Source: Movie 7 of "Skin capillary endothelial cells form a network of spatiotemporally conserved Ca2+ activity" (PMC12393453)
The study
The authors use two-photon microscopy to film calcium in capillary endothelial cells in the paw skin of living, anaesthetised adult mice, return to the same regions later, and test what the gap junction protein Connexin 43 and calcium channels do.

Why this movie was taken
It is a drug test in mice lacking Connexin 43 in endothelial cells (Cx43cKO, tamoxifen-induced). Endothelial cells express the calcium sensor GCaMP6s (green, brighter when calcium rises) and H2B-mCherry in nuclei (magenta). Top row: DMSO (vehicle); bottom row: nifedipine, an inhibitor of L-type voltage-gated calcium channels, both spread on the paw skin. Left: before treatment; right: the same region revisited 30-60 min after. Each recording is 200 frames, 3.44 s apart (11 min 28 s), from a 12 µm stack; clock printed. Scale bar 20 µm. The timelapse is followed by still maximum intensity projections of GCaMP6s over the recording, in a Lo-Hi fire colour scale.

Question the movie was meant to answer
Does endothelial calcium activity differ before and after each treatment, and if so, how?

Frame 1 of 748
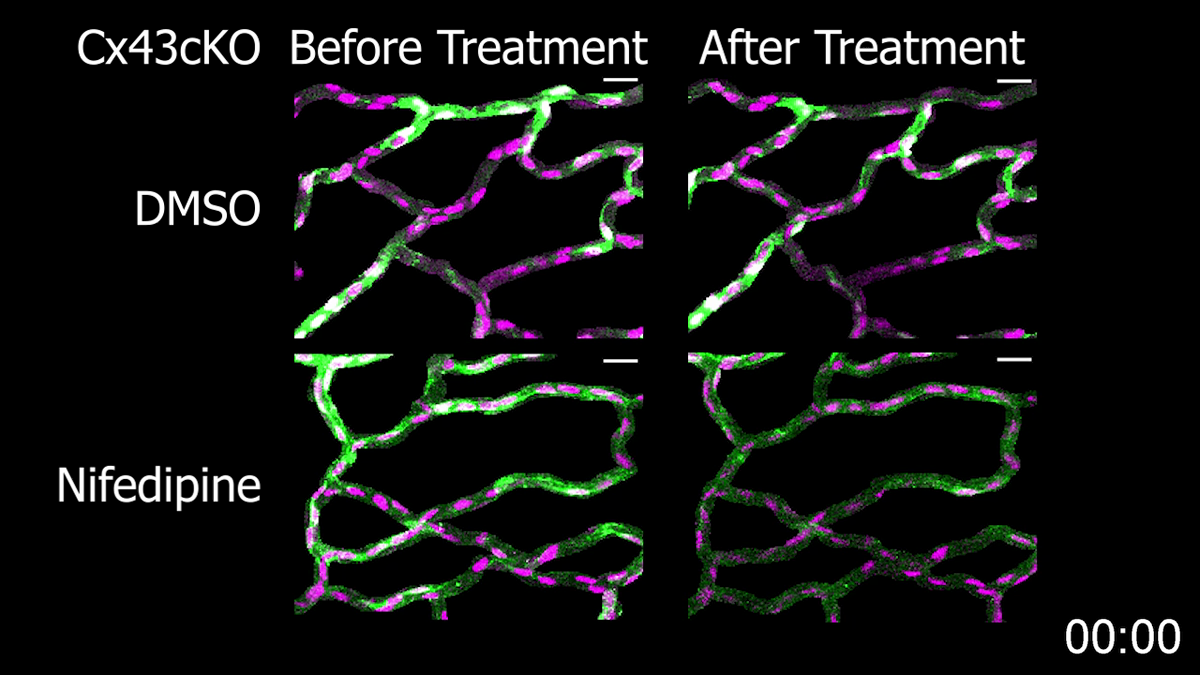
These skin capillaries are tubes walled by a single layer of thin endothelial cells, whose H2B-mCherry nuclei lie elongated along the vessel axis. In capillary endothelium generally, cytosolic calcium rises through release from the ER and entry across the plasma membrane, then pumps clear it; calcium helps control nitric oxide production, junctions and responses to flow. Gap junctions can pass ions and small messengers between neighbours. Here endothelial Connexin 43 is deleted, and the experiment asks whether the remaining activity needs L-type channels, which nifedipine blocks. Such currents have been recorded in some isolated microvascular endothelial cells [PMC13405336], but their role in intact endothelium is unsettled. Topical drug could also act indirectly, through contractile cells whose tone uses L-type channels [PMC11537984] or altered flow.

At the start, calcium is uneven among cells before either treatment: strongly GCaMP6s-bright stretches, some with bright nuclei, adjoin dim ones. After DMSO, this mosaic persists, with high signal in many of the same places, including the lower-left capillary and upper branch points. After nifedipine, the same network is intact, but most of its endothelium is dimmer and more uniform, with only a few brighter spots, suggesting lower calcium. Part of that may not be calcium: the H2B-mCherry nuclei, which should not respond to it, are also dimmer by roughly 30%, most of all in the left half of the region. After DMSO they change little. One time point also cannot separate sustained elevation from transients.

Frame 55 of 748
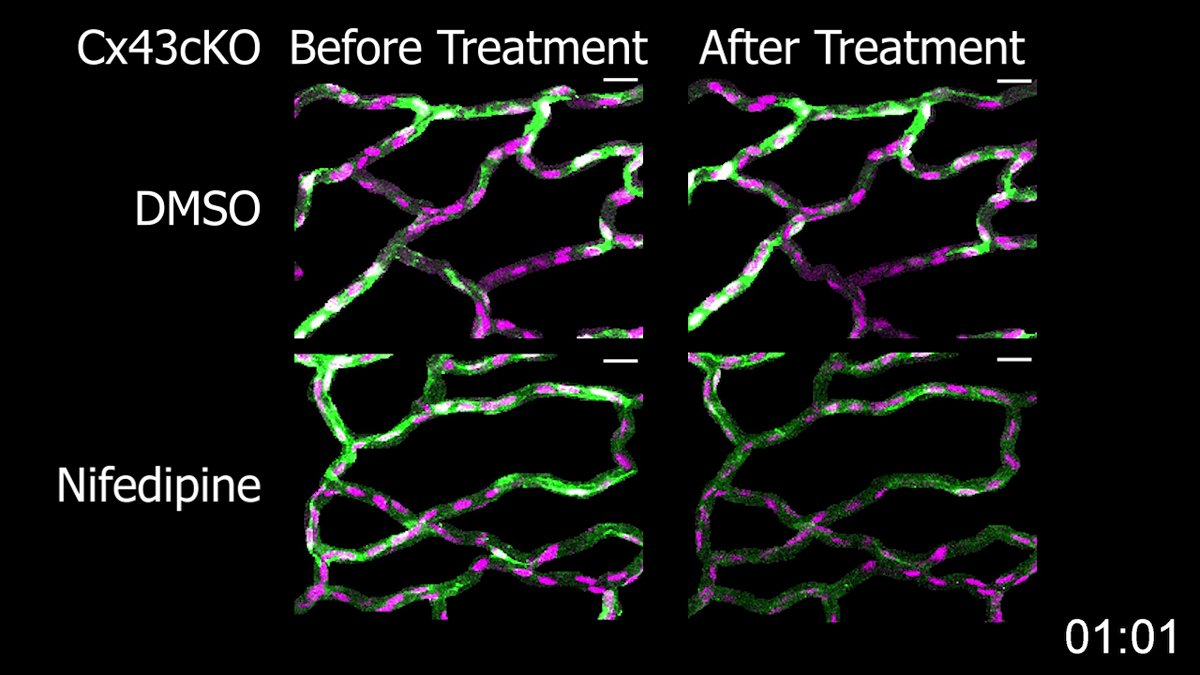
Individual endothelial cells raise and clear calcium at different times, so the mosaic contains both transients and sustained elevation. After DMSO, one cell in the thin connecting capillary is GCaMP6s-bright by 00:06, stays bright at 00:20 and has faded by 00:30. The upper capillary, dim at the start, brightens first toward its right branch point from about 00:17, then along most of its length by 01:01, either as a slow rise through one long cell or as neighbours activating in turn. The lower-left capillary stays high throughout.

Rises lasting tens of seconds fit ER release and membrane calcium entry outpacing the pumps. They occur without endothelial Cx43, so that connexin is not required for activity itself; any spread could use other connexins or a shared stimulus.

Before nifedipine, bright stretches also fluctuate within a persistently high background. After it, most cells stay dim, but not all are silent: the left part of the upper capillary brightens from about 00:27 to 00:44, to roughly twice its resting signal, and a cell where the side branch joins is bright from about 00:37 to 00:58. Distinct transients thus survive the drug from the first minute, while the high background does not return.

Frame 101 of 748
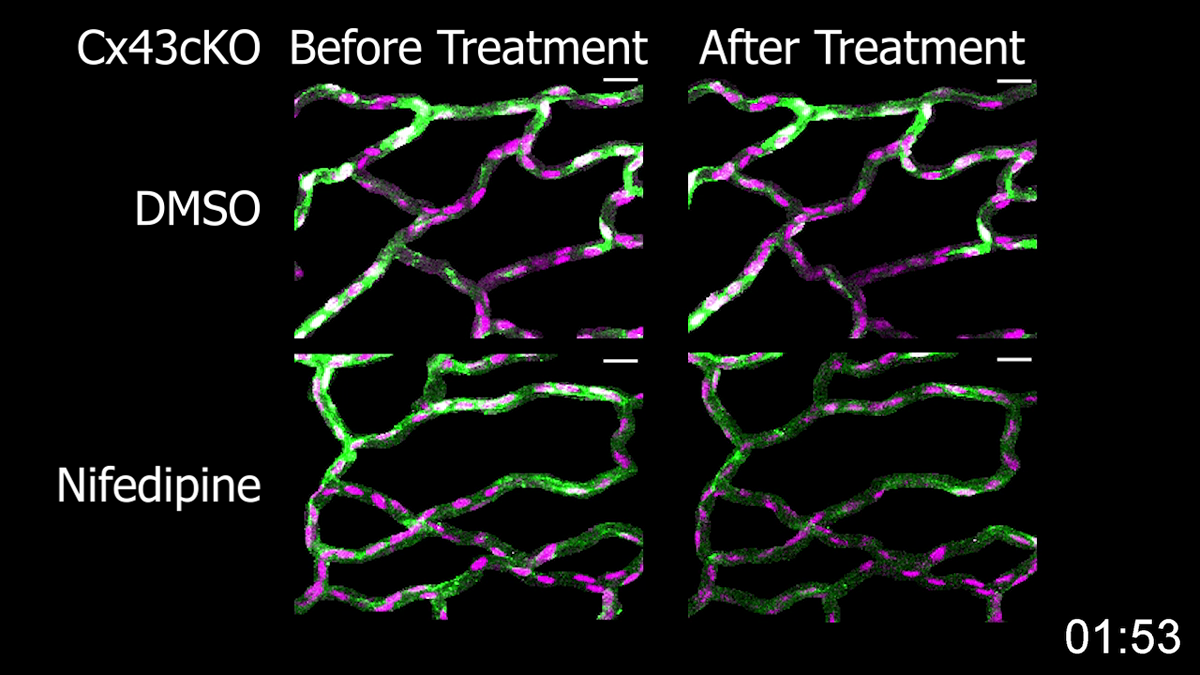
Before nifedipine, single endothelial cells fire brief calcium transients beside stretches that stay high. One cell near the lower right branch point is GCaMP6s-bright from about 01:05 to 01:15 and dim by 01:19. Another, in the middle capillary, brightens over its nucleus at 01:15 and has faded by 01:26. A cell near the lower crossing dims by 01:26, brightens again around 01:43 and fades by 01:53. These cells clear calcium within about ten seconds, and neighbours do not visibly follow, which fits local ER release or brief channel opening more than a spreading wave. The steadily bright stretches probably have prolonged entry, though high sensor expression remains possible.

After DMSO, the upper left branch stays high from its junction with the upper capillary, while the branch point at its other end partly dims by 01:53. The lower-left capillary remains high, so both modes persist with vehicle.

After nifedipine, activity takes a slower, weaker form: the right part of the upper capillary rises from about 01:32 and is still up at 01:53, and a cell below the left branch point brightens modestly from 01:43. The bright spot in the middle capillary barely changes. The drug has therefore not silenced this endothelium, but few cells reach the level common before it.

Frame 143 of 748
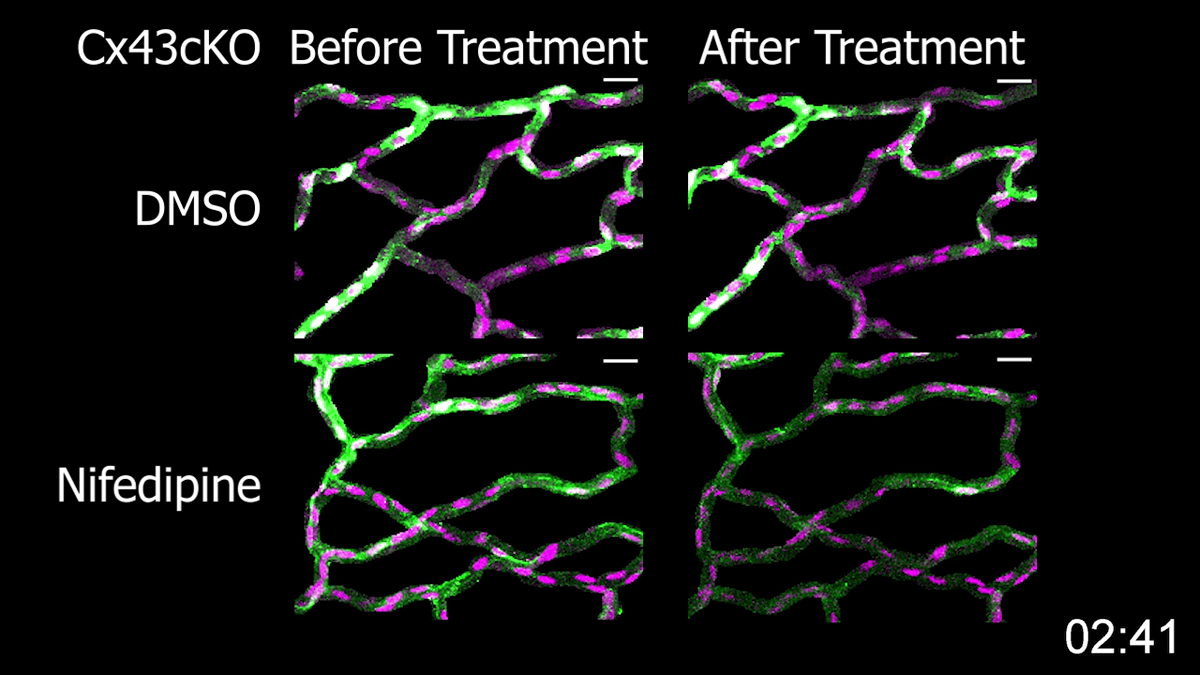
Endothelial cells keep switching between low and high calcium, and adjoining cells often move in opposite directions. Before DMSO, the thin connecting capillary loses its local GCaMP6s signal by 02:41, while cells in the link below the upper right branch point brighten from about 02:07 to 02:24 and fade, and those at the lower end of that link are bright at 02:41. After DMSO, the right half of the upper capillary, which had risen by 01:01, is dim again by 02:41, while the part by its left branch point and the lower-left capillary stay high. That rise was therefore a reversible elevation, not fixed high sensor expression. Such patchiness fits entry, release and clearance being set largely cell by cell; it does not exclude coupling through other connexins.

Before nifedipine, bright nuclei in the upper right capillary fade while the left capillary stays strongly active. After nifedipine, a clear transient appears: endothelium in the right-hand lower loop rises from about 01:53, peaks near 02:21 at more than twice its resting signal and has subsided by about 02:38. The upper capillary's slow rise ends at about the same time, and the middle-capillary spot strengthens from 02:24. Some cells can thus still load and clear calcium strongly despite the drug, probably through other entry routes, ER release or incomplete block, while the rest stay dim.

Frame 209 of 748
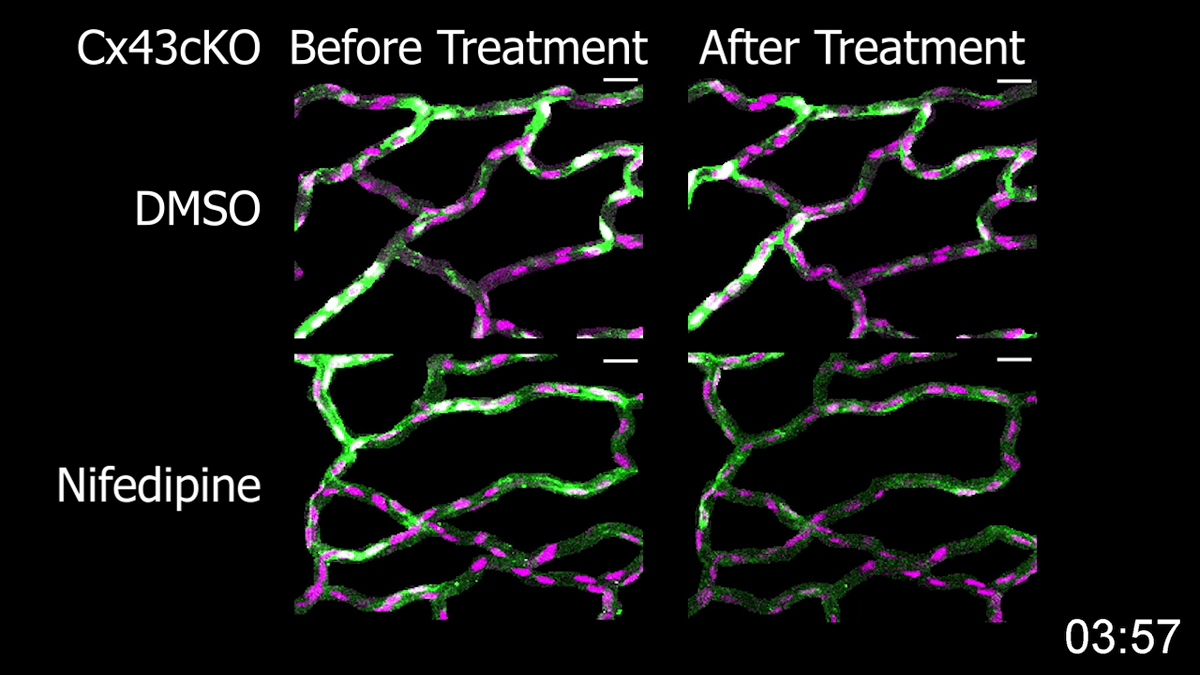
Endothelial calcium still rises and falls cell by cell, and some cells fire repeatedly. Before DMSO, the thin connecting capillary is GCaMP6s-bright at 02:52, dim by 03:05 and partly bright again near its lower junction at 03:43, so the stores or entry pathway recover within about a minute. Cells in the right-hand vertical capillary instead brighten from about 03:16 and remain high at 03:57, which fits prolonged entry. After DMSO, cells at the crossing above the lower-left capillary brighten from about 03:19 and the right half of the upper capillary rises again by 03:50, while the upper left branch loses its long elevation after 03:22. Vehicle thus leaves both activation and recovery possible.

Before nifedipine, a cell near the lower right flashes around 03:05, and the right end of the upper capillary brightens by 03:43. After it, several cells in the left part of the network become active: the left part of the upper capillary brightens again from 02:58 to 03:22, a cell just below the left branch point from 02:58 to 03:12, and cells along the left capillary from 03:12, peaking at about three times their resting signal and still up at 03:57. The cell at the side branch fires again near 03:40, while the middle-capillary spot weakens. Most endothelium stays dim, but repeated activation clearly survives the drug.

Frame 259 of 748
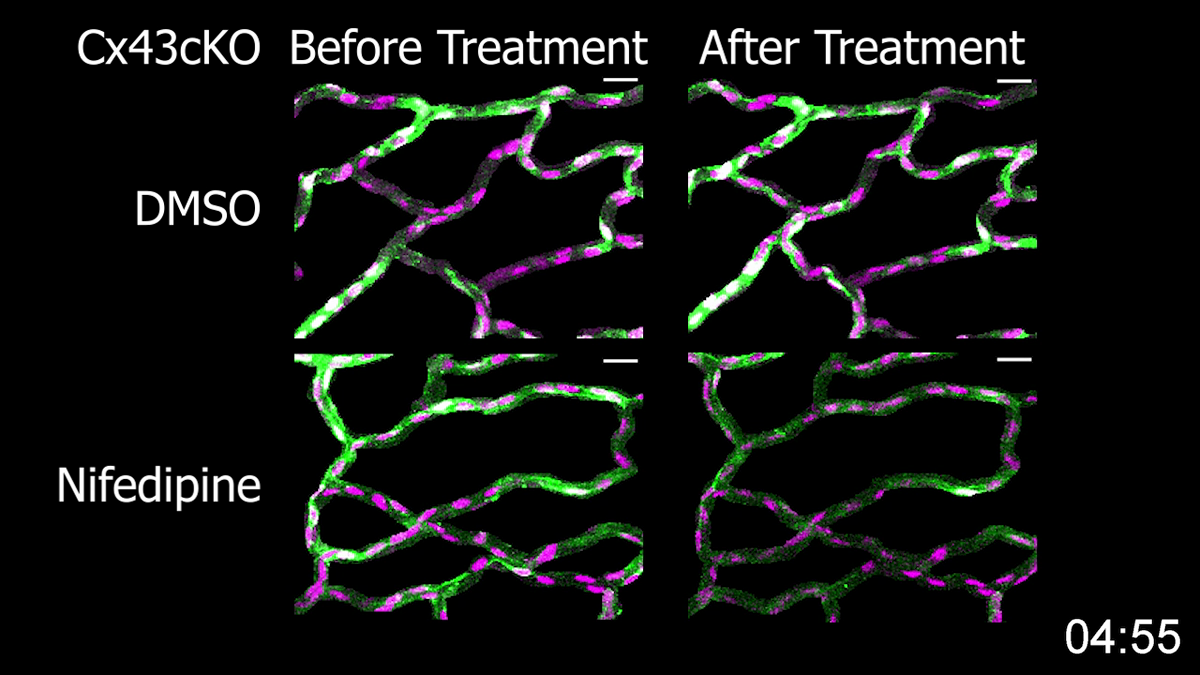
After DMSO, a single endothelial cell now fires repeatedly. Near the lower junction of the thin connecting capillary, it is GCaMP6s-bright at 04:14, dim by 04:24, weakly bright at 04:38, dim at 04:45 and strongly bright again at 04:55. Two full spikes about 40 seconds apart, with a small one between, fit cycles of ER release, clearance and refilling, though gated entry could also produce them and so few spikes do not establish a rhythm. Its neighbours do not visibly follow in step. Cells in the upper left branch, whose long elevation ended after 03:22, brighten again from about 04:31, while the lower-left capillary remains high.

Before nifedipine, calcium rises in the left vertical capillary and in a cell near the lower right crossing by 04:55, amid the high background. After it, the left capillary's rise subsides by about 04:24, while the right part of the middle capillary, weaker at 03:57, rises from 04:07 and stays up. The right-hand lower loop, active near 02:21, brightens again more weakly around 04:11-04:52, and a short stretch just above the crossing rises and falls near 04:04. These returns show that nifedipine leaves some cells able to raise calcium repeatedly, yet each rise stands alone in a dim network.

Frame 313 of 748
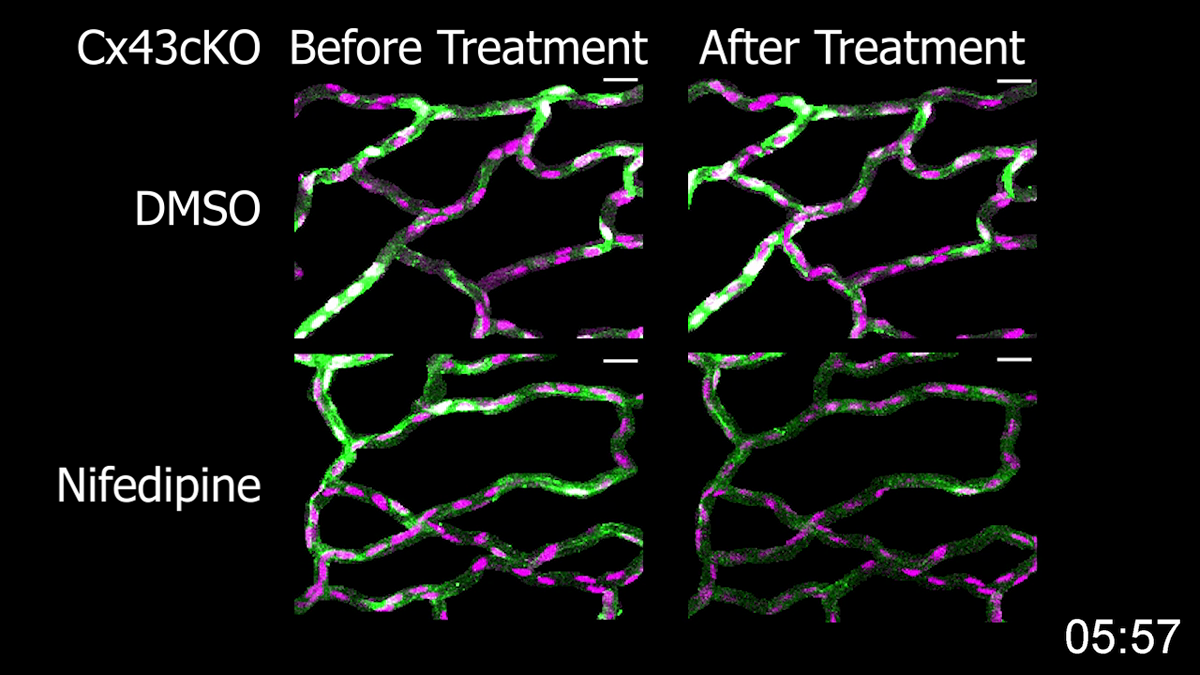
Endothelial cells keep filling and clearing calcium on independent schedules, and repeated firing is evident before vehicle too. Before DMSO, cells in the thin connecting capillary are GCaMP6s-bright at 04:55, dim by 05:16, bright near its lower junction at 05:23, dim at 05:37 and bright again from 05:50. Repetition within about half a minute fits release and refilling, and shows that DMSO is not needed to cause it. The far half of the upper left branch instead rises at about 04:52 and is still high at 05:57, a prolonged elevation in the same network. After DMSO, the repeatedly firing cell is quiet again by 05:57, while the lower-left capillary remains high.

Before nifedipine, the cell near the lower right crossing clears its signal by 05:06, and the right end of the upper capillary also dims. Meanwhile, the right-hand lower loop brightens by 05:16, and a cell in the bottom capillary flashes around 05:23. Activity thus changes cells rather than ending.

After nifedipine, the middle-capillary spot weakens after 05:09, but other cells take over: the left capillary is elevated again from 04:59 to 05:50, the cell at the side branch fires from 05:02 to 05:16, and a cell at the lower edge of the right-hand loop rises more weakly from 05:23 to 05:44. Residual activity therefore also shifts among cells, at a much lower overall level.

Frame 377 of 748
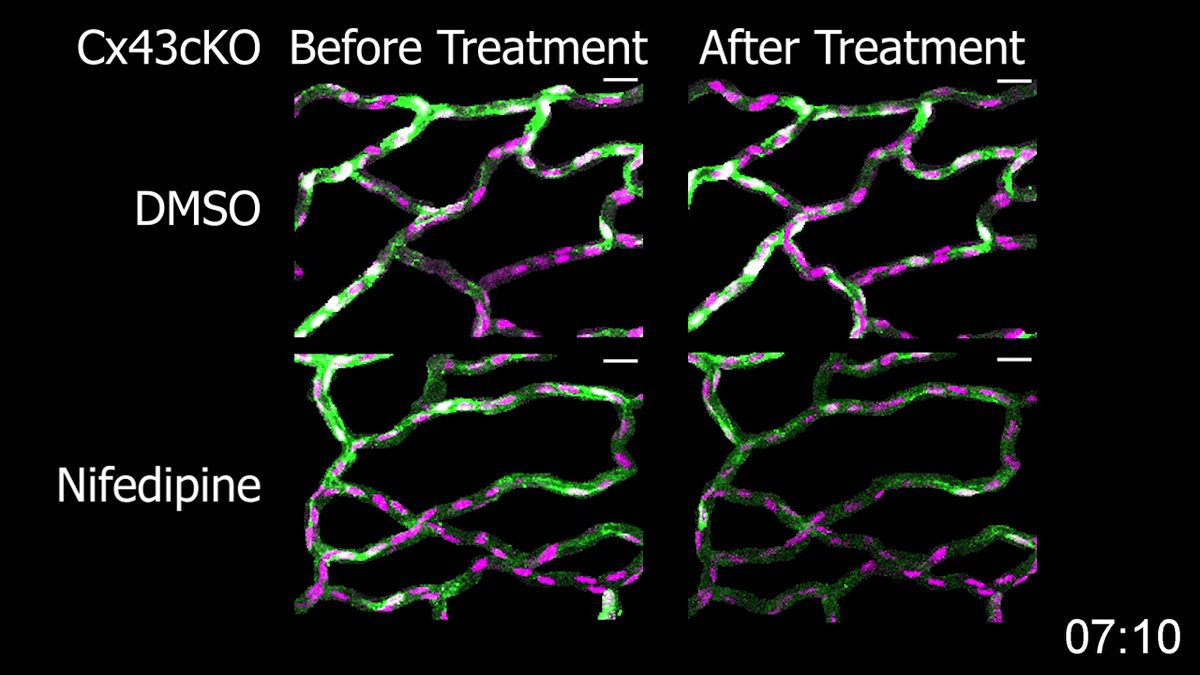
Endothelial cells keep activating in new places, and after nifedipine one cell now sustains activity. Where the side branch joins the upper capillary, the cell that had fired briefly several times becomes GCaMP6s-bright at about 06:04 and stays elevated, with fluctuations, through 07:10. Cells in the left capillary rise again from 06:42 and the right-hand lower loop from 06:49, while the middle-capillary spot remains visible. Residual activity can thus recur in the same cells and last more than a minute. The rest stays dim, which fits a drug that lowers calcium or makes activation rarer without abolishing it; drug-insensitive entry, ER release or incomplete block could supply what remains.

Before nifedipine, a cell in the short lower-right branch brightens from about 06:35 and is still high at 07:10, within a much brighter network.

Before DMSO, the thin connecting capillary stays mostly quiet after about 06:08, so its repeated firing comes in bouts. A cell just below its lower junction flashes at 06:49-07:03 and has cleared by 07:10, and the upper left branch ends its long elevation by about 06:30. After DMSO, endothelium below the corresponding junction is bright at 06:56 and 07:10, so vehicle still permits strong activation.

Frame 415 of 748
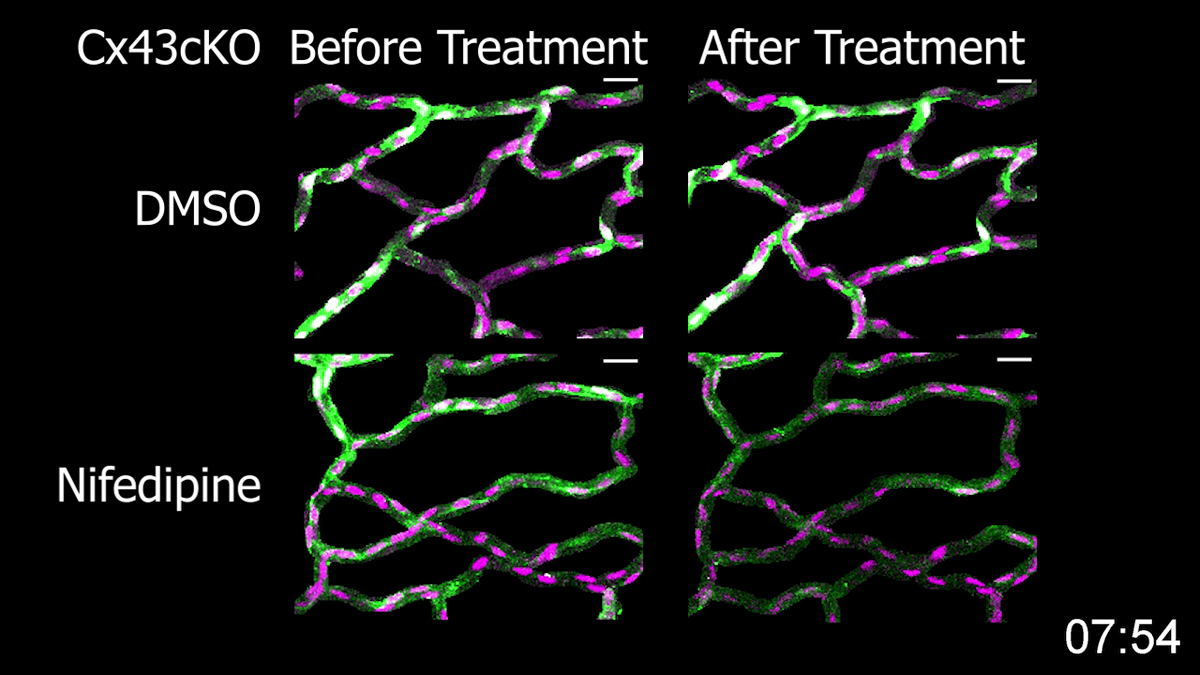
Under nifedipine, one bout of endothelial activity ends while another cell flashes. Just above the left branch point, a cell becomes strongly GCaMP6s-bright from 07:10 to 07:27, reaching about twice its resting signal, then clears. The cell where the side branch joins the upper capillary peaks once more near 07:34 and is dim by 07:47, closing an elevation that had lasted about a minute and a half. The rises in the left capillary and right-hand lower loop have subsided by about 07:34 too. ER release or drug-insensitive entry could drive these events; incomplete channel block is also possible. Only the middle-capillary spot clearly persists at 07:54.

Before nifedipine, the short lower-right branch dims after 07:51, but most endothelium stays brighter than after the drug.

Before DMSO, the thin connecting capillary ends its quiet period at about 07:16 and stays active, endothelium below its lower junction is bright from 07:30 to 07:51, and a cell at the bend below the upper right branch point flashes around 07:37 and clears by 07:47. After DMSO, the cell near the lower junction dims by 07:23 and is bright again at 07:47, resuming repeated firing while the lower-left capillary stays high.

